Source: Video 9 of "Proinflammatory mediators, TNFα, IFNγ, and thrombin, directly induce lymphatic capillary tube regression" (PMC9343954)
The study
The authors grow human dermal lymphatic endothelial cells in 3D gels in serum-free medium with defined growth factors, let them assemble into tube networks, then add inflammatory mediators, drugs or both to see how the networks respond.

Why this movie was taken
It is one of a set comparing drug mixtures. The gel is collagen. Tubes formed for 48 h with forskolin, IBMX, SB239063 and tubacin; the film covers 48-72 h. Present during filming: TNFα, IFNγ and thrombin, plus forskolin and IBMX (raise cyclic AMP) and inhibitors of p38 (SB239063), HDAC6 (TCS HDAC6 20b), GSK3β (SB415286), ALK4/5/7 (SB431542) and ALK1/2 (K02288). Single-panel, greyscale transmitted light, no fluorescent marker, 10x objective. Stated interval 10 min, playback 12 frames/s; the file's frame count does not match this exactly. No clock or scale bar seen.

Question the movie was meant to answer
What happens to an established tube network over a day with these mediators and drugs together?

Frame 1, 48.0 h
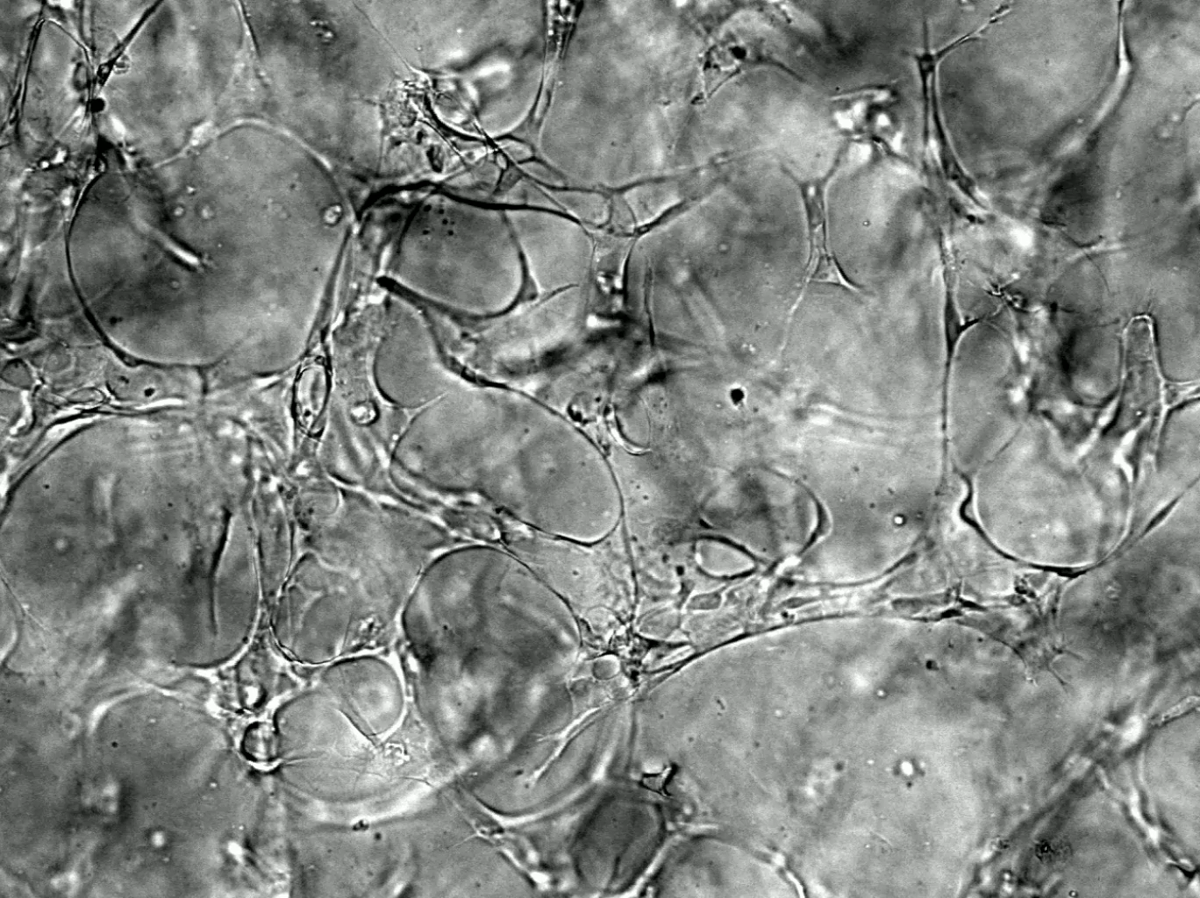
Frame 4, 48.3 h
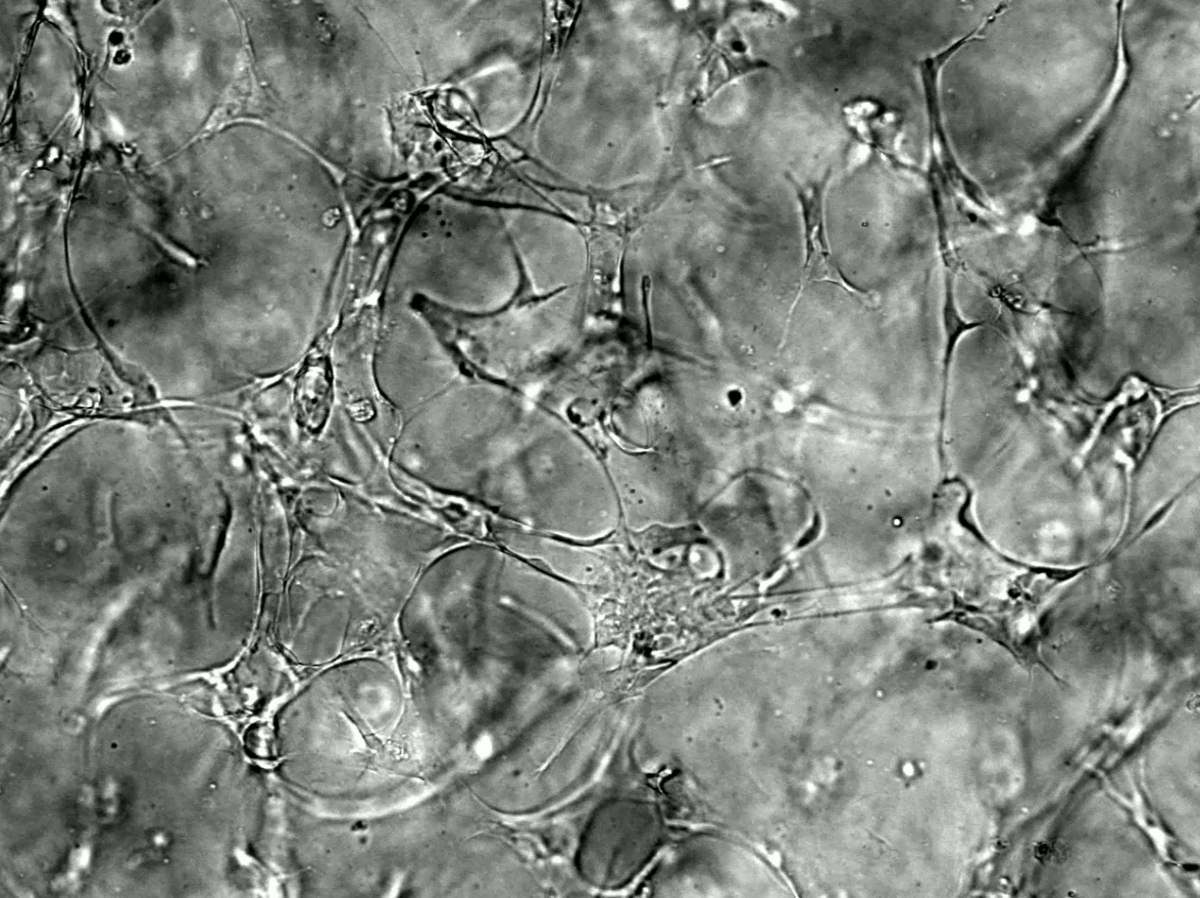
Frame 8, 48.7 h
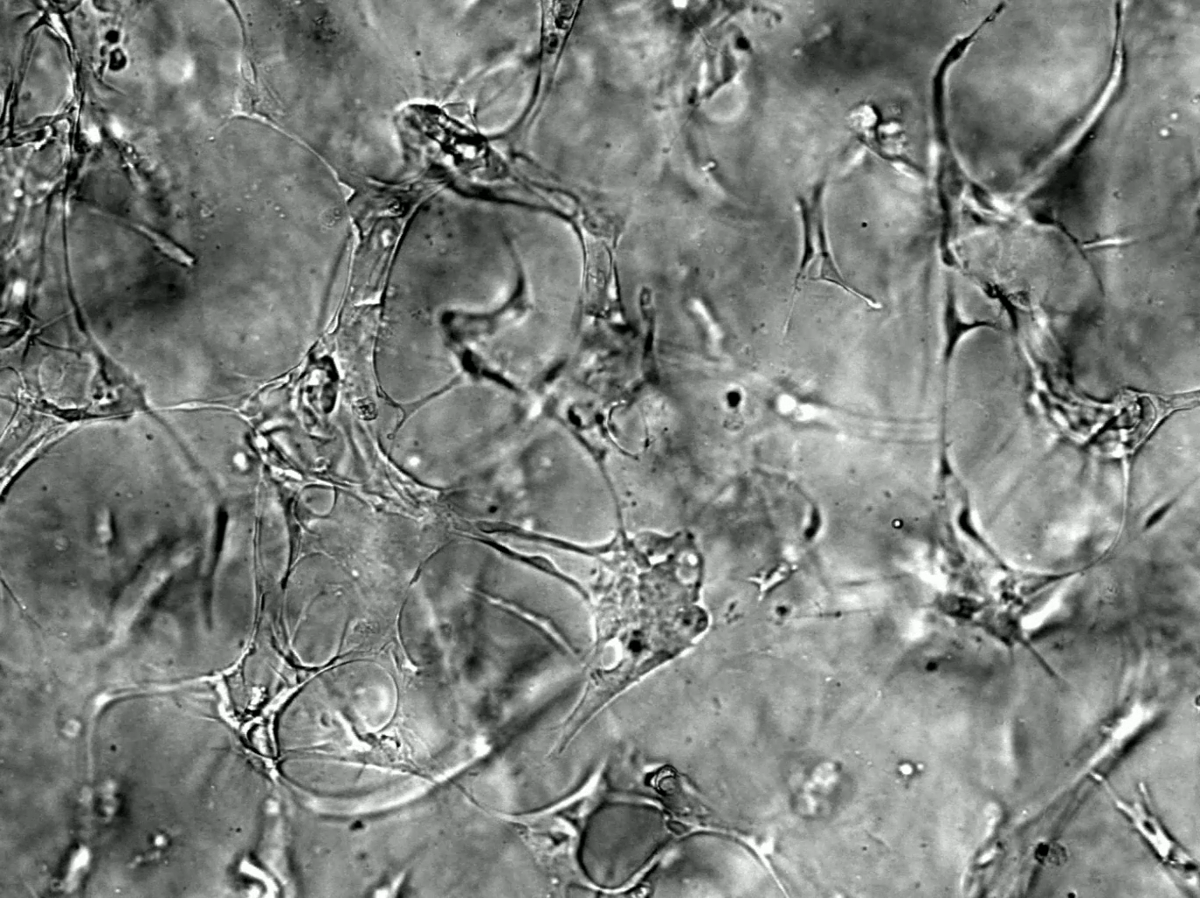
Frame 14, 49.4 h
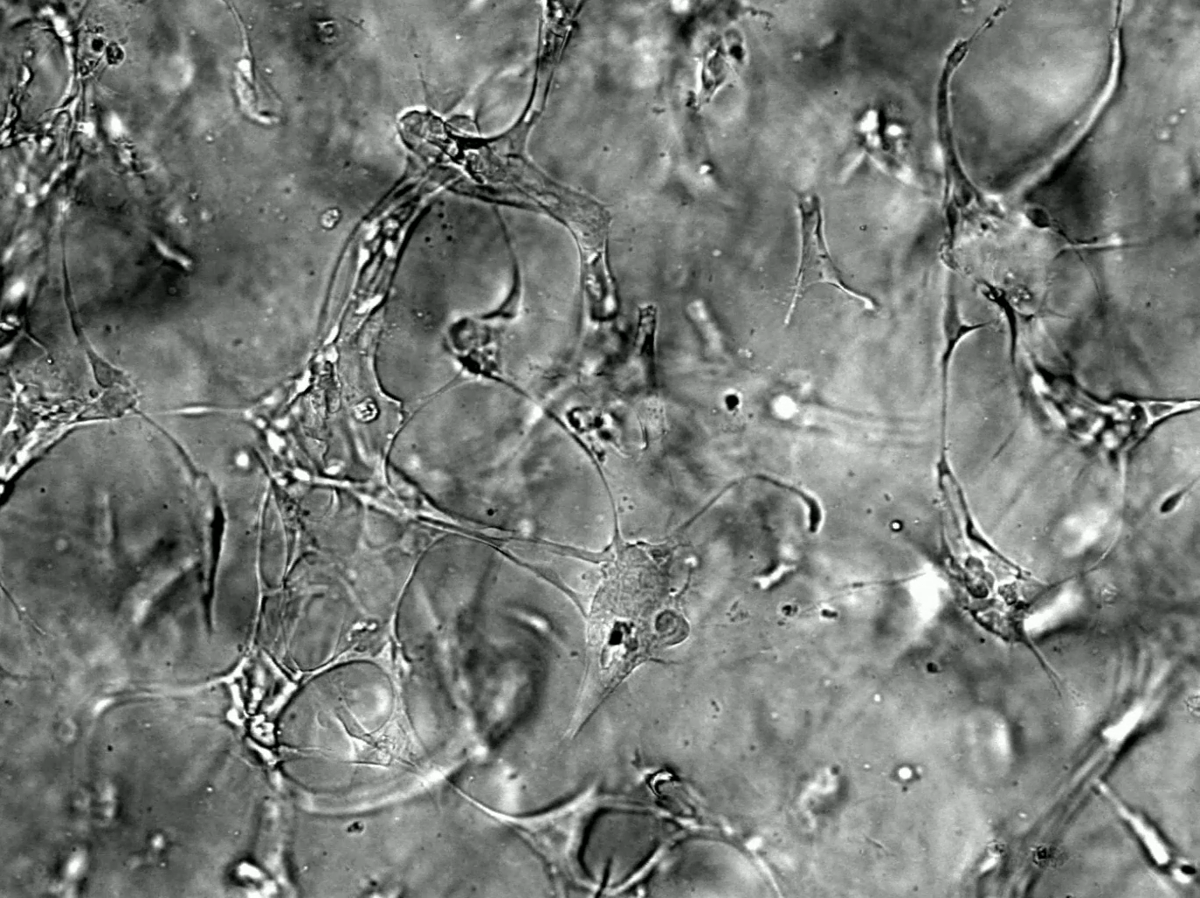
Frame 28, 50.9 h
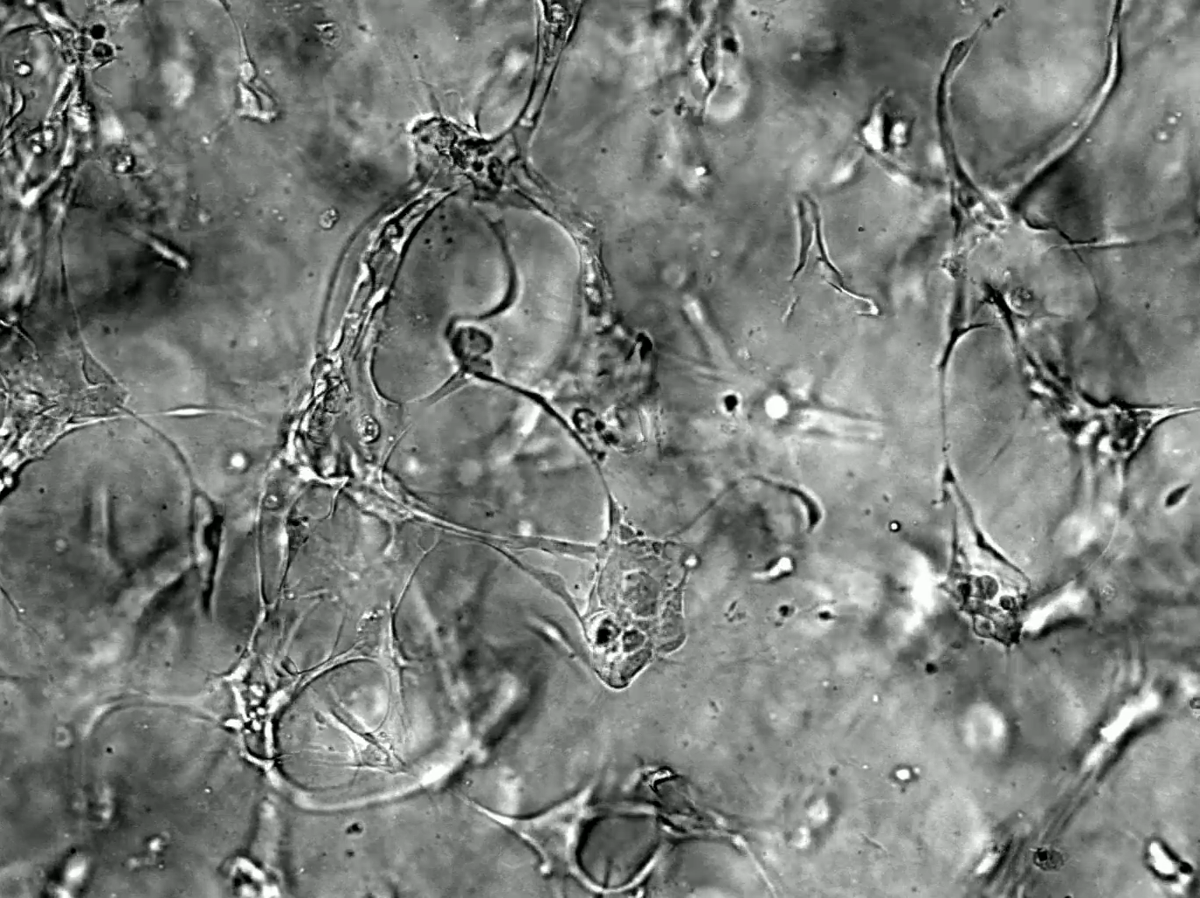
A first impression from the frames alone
A cord withdraws, then grows back along nearly the same line to the same strand, then withdraws again. Seen: at 48.0-49.4 h the pale double line reaches or nearly reaches the long left strand. Its visible tip then moves back until about 51.4 h, advances slowly from about 53 h, overlaps the same strand near 62.4-63.8 h, and is short again by 69.9-72.0 h. The notes described the later advance but not that this path was occupied at the start. Established: endothelial cells can leave proteolysed tunnels and basement-membrane sleeves in collagen, which can guide regrowth. Inference: the damaged network may keep a matrix record of its old layout, so late protrusion could be re-use of an old route and not random probing. The cord is out of sharp focus, so part of the tip movement may be a change of depth.

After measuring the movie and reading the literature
Lymphatic cord retracts and re-extends from its stump
One lymphatic cord pulls back, grows out again along almost the same line and pulls back once more, but part of it stays in place throughout, so whether the gel keeps a memory of the old route is untested.

What could not be tested comes first: depth, matrix tracks and regrowth direction in many cords. The claim kept is about one cord in one movie.

The first reader saw a pale cord in a drug-treated, inflamed lymphatic network pull away from a neighbouring strand, grow back along the old line, and pull away again. The pixels bear this out. Aligned to a fixed particle, the cord's end sits at the strand for the first hour or so and shortens by about 50 pixels by 51.8 h. It advances to 55.6 h, slips back until about 58 h, reaches or nearly reaches the strand near 62-64 h, and is short again at about 71.5 h. By eye, tip jumps at the later refocus steps are at most about 10 pixels, and the main strokes lie between steps. The onset of the first withdrawal and the small second slip are less secure. Joining with the strand is not shown.

The line is closely repeated: the wall centre is 426.5 before and 427 after. This could be memory in the gel, but the cord kept a stump that points the same way. Extrapolating it by hand lands about 7 pixels off, within the cord's width yet less exact than the old path. A search for a leftover track gave a mixed answer: similarity to the earlier profile beat offset controls in four windows, one with the tip already partly back, and failed in five. Fixed background or compression could cause either result.

Among five other movies opened, one measured cord, in Video 8, re-extends along its axis between f28 and f56; its earlier collapse overlaps large frame steps. A second Video 8 cord and a sprout in the mediator-free Video 4 look similar only by eye. Videos 7 and 15 are untested for this, and Video 5 was only glanced at.

I favour a stump cycling through extension and retraction, about 70%, with re-use of a tunnel or sleeve at about 20%. The movement is seen; the cause is not.

The source paper uses Videos 4-9 to illustrate rescue; Figure 5, the one figure I opened, shows end-points, and keyword searches of text and supplement found no mention of regrowth. The nearest opened paper documents extending and retracting endothelial sprouts in gel (PMC6946139). On re-use, PMC6863948 found regrowth from persistent vessels, not empty sleeves, after long regression, while citing sleeve re-use after short regression. What is left as new is a slow lymphatic example, n = 1, of a known kind.

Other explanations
1. Re-use of a tunnel or matrix sleeve, about 20%. For: same axis and end point. In the vacated corridor, correlation with the f12-15 profile beat every tested y-offset in four windows: f38-46 (0.53 against a best of 0.42), f47-56 (0.55 against 0.37), f57-66 (0.64 against 0.42, but the tip had partly returned) and f220-228 (0.62 against 0.45). Contrast at f38-46 was 3.7 against 2.2 and 2.7 in the neighbouring bands. A faint line near y=418 is visible at f38-56. Against: correlation did not beat offsets at f26-29 (0.52 against 0.56), f31-38 (0.51 against 0.56), f91-96 (0.18 against 0.48), f97-102 (0.45 against 0.68) and f205-216 (0.30 against 0.51); contrast at f220-228 was only 1.9, against 4.2 and 1.7. Fixed background texture and video compression could also give such correlations. The track test is therefore mixed and insensitive, not negative (all).

2. Tip tilting in depth, about 6%. For: the cord is out of focus and its wall pattern changes with focus. Against: blunt ends move smoothly between refocus steps, whose by-eye jumps are at most about 10 px.

3. Attraction to, or tension with, the same strand as main cause, about 4%. For: it ends beside the strand twice, and the strand drifts right from 944 to 948 as the cord first leaves (f1-17), which could be released tension. Against: at the second approach the strand moves from 946 (f121) to 951 (f145), away from the cord, not toward it; contact is unproven.

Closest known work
Nearest opened: PMC6946139 (opened by keyword). Endothelial sprouts in a 3D gel extend and retract protrusions over minutes to seconds, with length plotted. Same: back-and-forth sprout ends in gel. Differs: finer and faster protrusions of angiogenic sprouts; no path-re-use claim in passages read. What is left as new: one lymphatic cord doing this over hours in a mediator-and-drug-treated network, with its axis returning within about 1 px.

PMC6863948 (opened by keyword): in rat cornea after 30 days of regression, regrowth came from persistent partly regressed vessels, not empty sleeves; it cites Mancuso's tumour study for sleeve re-use after 7 days, and finds sleeves connected and partly occupied after 7 days. Same: regrowth from a partly regressed survivor. Differs: blood vessels, in vivo, days.

Not opened, abstracts only: PMC12702683 (zebrafish tip cells extend and retract before reaching the target vessel), PMC10059686 (sprouts form and retract after SUN1 loss), PMC8484481 (collagen fibres guide capillary regrowth in zebrafish fin). The Davis-laboratory guidance-tunnel paper was searched for and not found; tunnel guidance is background knowledge here.

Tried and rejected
A single-threshold column-contrast tip measure was unstable where the cord is faint and was replaced by a background-normalised ridge measure. The round bead was dropped as reference after its match fell below 0.5. A whole-field present-absent-present scan did not list the main cord among its top hits, so its counts are unused. Traces of the second Video 8 cord and the Video 4 sprout were too noisy. The strand tracker had outliers (for example 979 at y=370, f113; 969 at y=450, f33-41). My first draft called the leftover-track test free of correlation above offset controls; rechecking a check showed it is mixed, and the report is corrected. No tool calls remained for further tests.

